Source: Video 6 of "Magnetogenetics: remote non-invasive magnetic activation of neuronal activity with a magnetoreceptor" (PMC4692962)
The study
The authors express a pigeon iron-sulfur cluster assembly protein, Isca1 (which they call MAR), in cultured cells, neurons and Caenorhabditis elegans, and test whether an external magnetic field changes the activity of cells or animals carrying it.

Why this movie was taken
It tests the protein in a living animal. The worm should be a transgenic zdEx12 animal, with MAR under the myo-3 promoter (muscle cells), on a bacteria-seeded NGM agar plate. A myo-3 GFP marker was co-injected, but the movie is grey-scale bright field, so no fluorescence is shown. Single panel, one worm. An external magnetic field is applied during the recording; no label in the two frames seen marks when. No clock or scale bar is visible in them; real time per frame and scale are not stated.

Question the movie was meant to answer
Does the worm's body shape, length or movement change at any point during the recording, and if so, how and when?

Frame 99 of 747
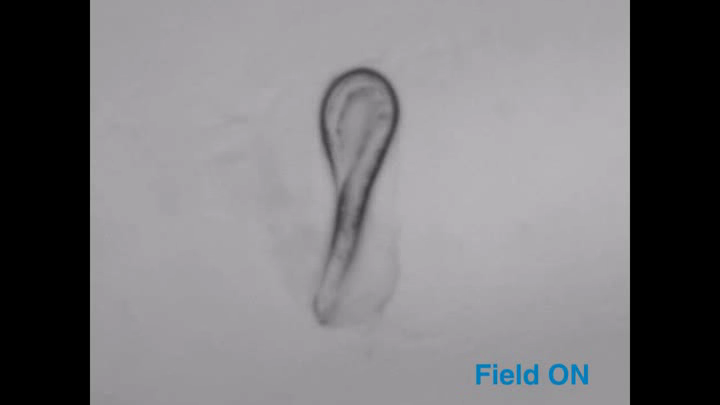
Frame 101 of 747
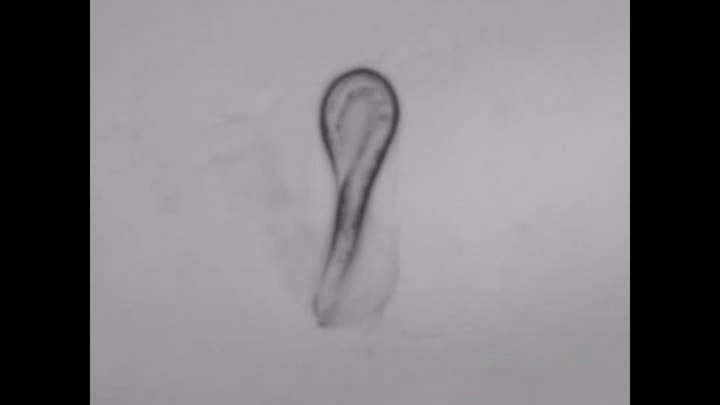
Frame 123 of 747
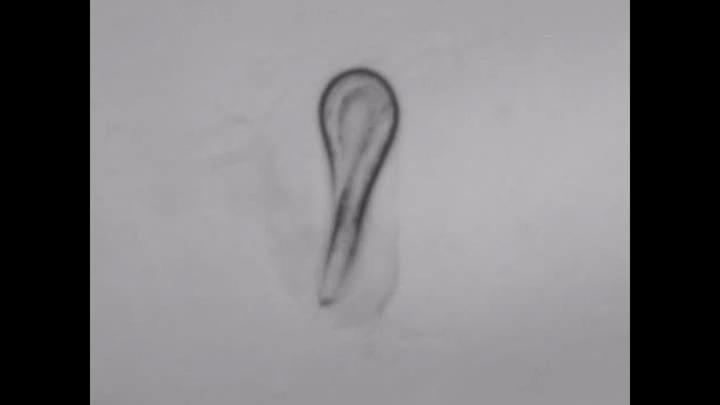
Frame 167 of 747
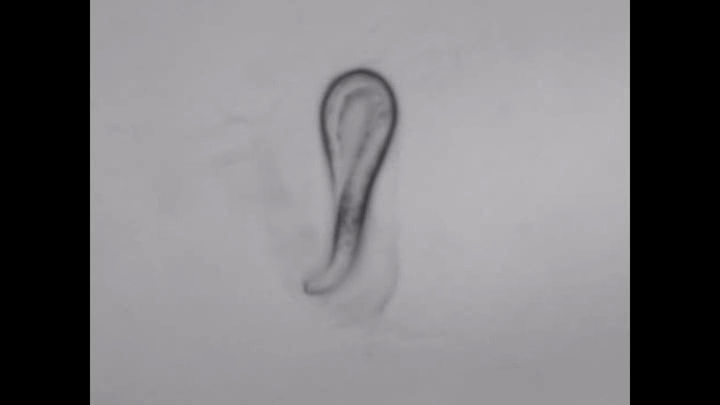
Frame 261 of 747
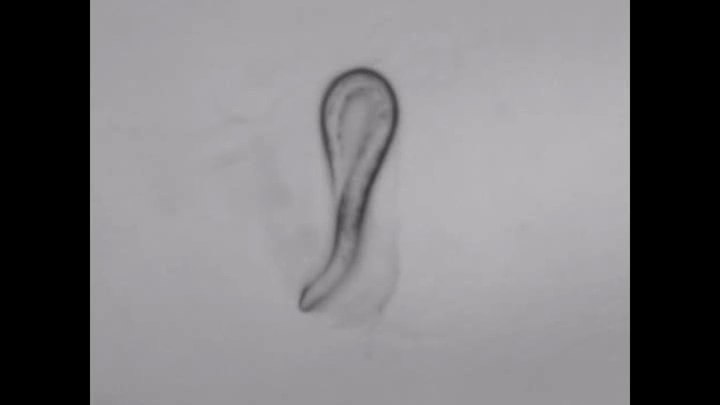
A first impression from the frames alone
A tail-to-head contraction sequence repeats three times on what looks like the worm's own clock. Seen: the hidden limb slides in toward the crossing (99-107, 363-365, 625), the loop broadens and the crossing moves back (about 119, 379, 640), and the free limb then withdraws by about a tenth of the folded reach (123-128, 384-387, 649). By the notes' closer timing, the sequence starts at about 97, 359-361 and 621-623, so it recurs every 260-262 frames, with withdrawal 20-22 frames after the start. Established: the defecation motor program contracts posterior and then anterior body muscle on an intestinal clock of roughly 45-60 s. The delay here is about 8% of the cycle, close to the known ratio whatever the frame rate. Inference: what looks like a contraction around each field pulse is probably routine defecation. The background does not mention this behaviour, and it would strongly confound the test of MAR.

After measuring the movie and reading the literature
One worm's "magnetic" contraction resembles routine defecation
In the one worm filmed, all three body contractions shown as a response to a magnetic field run from one end to the other and recur at nearly equal intervals, as the worm's ordinary defecation cycle does, but the film has no field-free control to prove the field was not involved.

The decisive tests are missing: no field-free recording, no wild-type or mutant movie, no gut calcium, no clock. What follows concerns one worm and three events; what caused them is untested.

A worm with the pigeon iron-sulfur protein in its muscles lies folded, one limb beneath the other. The paper presents its shortening as simultaneous muscle contraction evoked by a magnetic field, and Fig. 5b appears to show this same animal.

The movement is real but not simultaneous. Optical flow shows the hidden limb pulled toward the loop three times, each about 33 times the noise; outside these events nothing exceeds a seventh of that size. The limb then slides back, and about 26 frames after the first pull the blunt free end, probably the head, withdraws by roughly an eighth of the folded reach, 3 of 3 times.

This matches the order of the defecation motor program: posterior contraction, relaxation, anterior contraction. In PMC4657007 the two contractions are 4.5 s apart, in cycles of 50-60 s. If 26 frames are 4.5 s, this cycle is about 45 s. That is inference, and somewhat short for that paper; the ratio of gap to cycle is 0.10, not the 0.075 its figures imply.

Timing leans toward an internal clock. Events peak 261.3 and 260.6 frames apart, while labels come on 276 and 264 apart. Delays are 50, 35 and 32 frames. A steady clock leaves 0.19 frame rms, a fixed delay 7.9. The last two delays are similar, so the distinction rests mainly on the first event. All three head withdrawals start after the label ends, and the "Field ON" panel of Fig. 5b looks most like such a moment (by eye).

The main evidence the other way is Fig. 5c: a sharp, aligned dip in 24 transgenic worms and none in 20 wild-type worms. Its two-step form resembles a defecation cycle, and cycles at random phase would average flat, but I found no statement that traces were aligned to the response. Alternatively the field, or handling the apparatus, reset the clock, as touch, vibration and light can: about 10%.

Two mec-4 worm movies could not test this; my length measurement failed on them. Critiques I opened in part dispute the cell data or the physics, and no passage seen mentions defecation. The behaviour is ordinary. What may be new is noticing it in this movie. Filming without pulses, or in mutants lacking either contraction, would decide.

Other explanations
1. Field triggers or resets a real DMP, or operating the apparatus does so by vibration or light (about 10%). For: touch, vibration and blue light reset this clock (PMC4657007); explains Fig. 5c; events follow labels 3 of 3. Against: unequal delays with equal intervals; two intervals cannot exclude it.
2. Direct MAR-driven muscle contraction (about 8%). For: 3 of 3 follow labels; Fig. 5c with flat N2. Against: the text says simultaneous, but the film shows one end then the other about 26 frames apart, 3 of 3. A free clock at random phase puts all three events within 50 frames of label onset with probability 0.12 (event 1 sits at the window edge), so the coincidence is weak evidence. That sum takes the near-equal label interval as given.
3. Reversal or escape withdrawal (about 3%). Against: the loop stays in place and the hidden limb moves first.
4. Off-response (about 2%). Withdrawal starts 19, 5 and 1 frames after label end, not fixed; the posterior phase starts 6-22 frames before label end.
5. Artefact of drift, focus or splicing (about 1%). Against: no repeated frames; the two ends move in opposite directions at different times; three matching copies. The free tip does go out of focus after withdrawal, which affects amplitude, not hidden-limb timing.

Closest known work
Nearest: PMC4657007 (opened): DMP measured by body length, two contractions 4.5 s apart, 50-60 s period, resettable by touch, vibration and light. Same kind of sequence; no magnetism, no MAR. What is left as new: pointing out that one worm in a magnetogenetics movie shows such a sequence, 3 of 3 times.
PMC4692962 (opened): the source; same contraction, read as magnetic activation.
PMC5352684 (opened by search words): Pang et al., no calcium response to magnetic fields in MagR cells or neurons; the passages returned concern cells only.
PMC6240619 (opened by search words): reply defending Long et al., citing behavioural evidence; no mention of defecation seen.
PMC5470037 (opened by search words): calls the cell and worm-muscle claims of Long et al. improbable because all these cells already express ISCA1 homologues; defecation not raised in the passages seen.
PMC5016093 (opened by search words): Meister's physical critique; no match for elegans, worm or Long et al.
PMC9985618 (abstract only): C. elegans not a robust model for the magnetic sense; different question.

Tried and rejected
Whole-frame difference for timing: dominated by compression flicker. Tip position alone: also moves at about 518 and 576; hidden-limb flow separates the events. Worm area and skeleton length in the mec-4 movies: unstable, not used. Frame rate: no clock; matching Fig. 5c gives about 4-10 frames/s depending on the feature chosen, so it does not fix the period. Computed match of Fig. 5b to frames: figure file not available to the script. Six literature searches, at least one aimed directly at a defecation confound in this study, returned no such critique; this covers openly licensed titles and abstracts only.

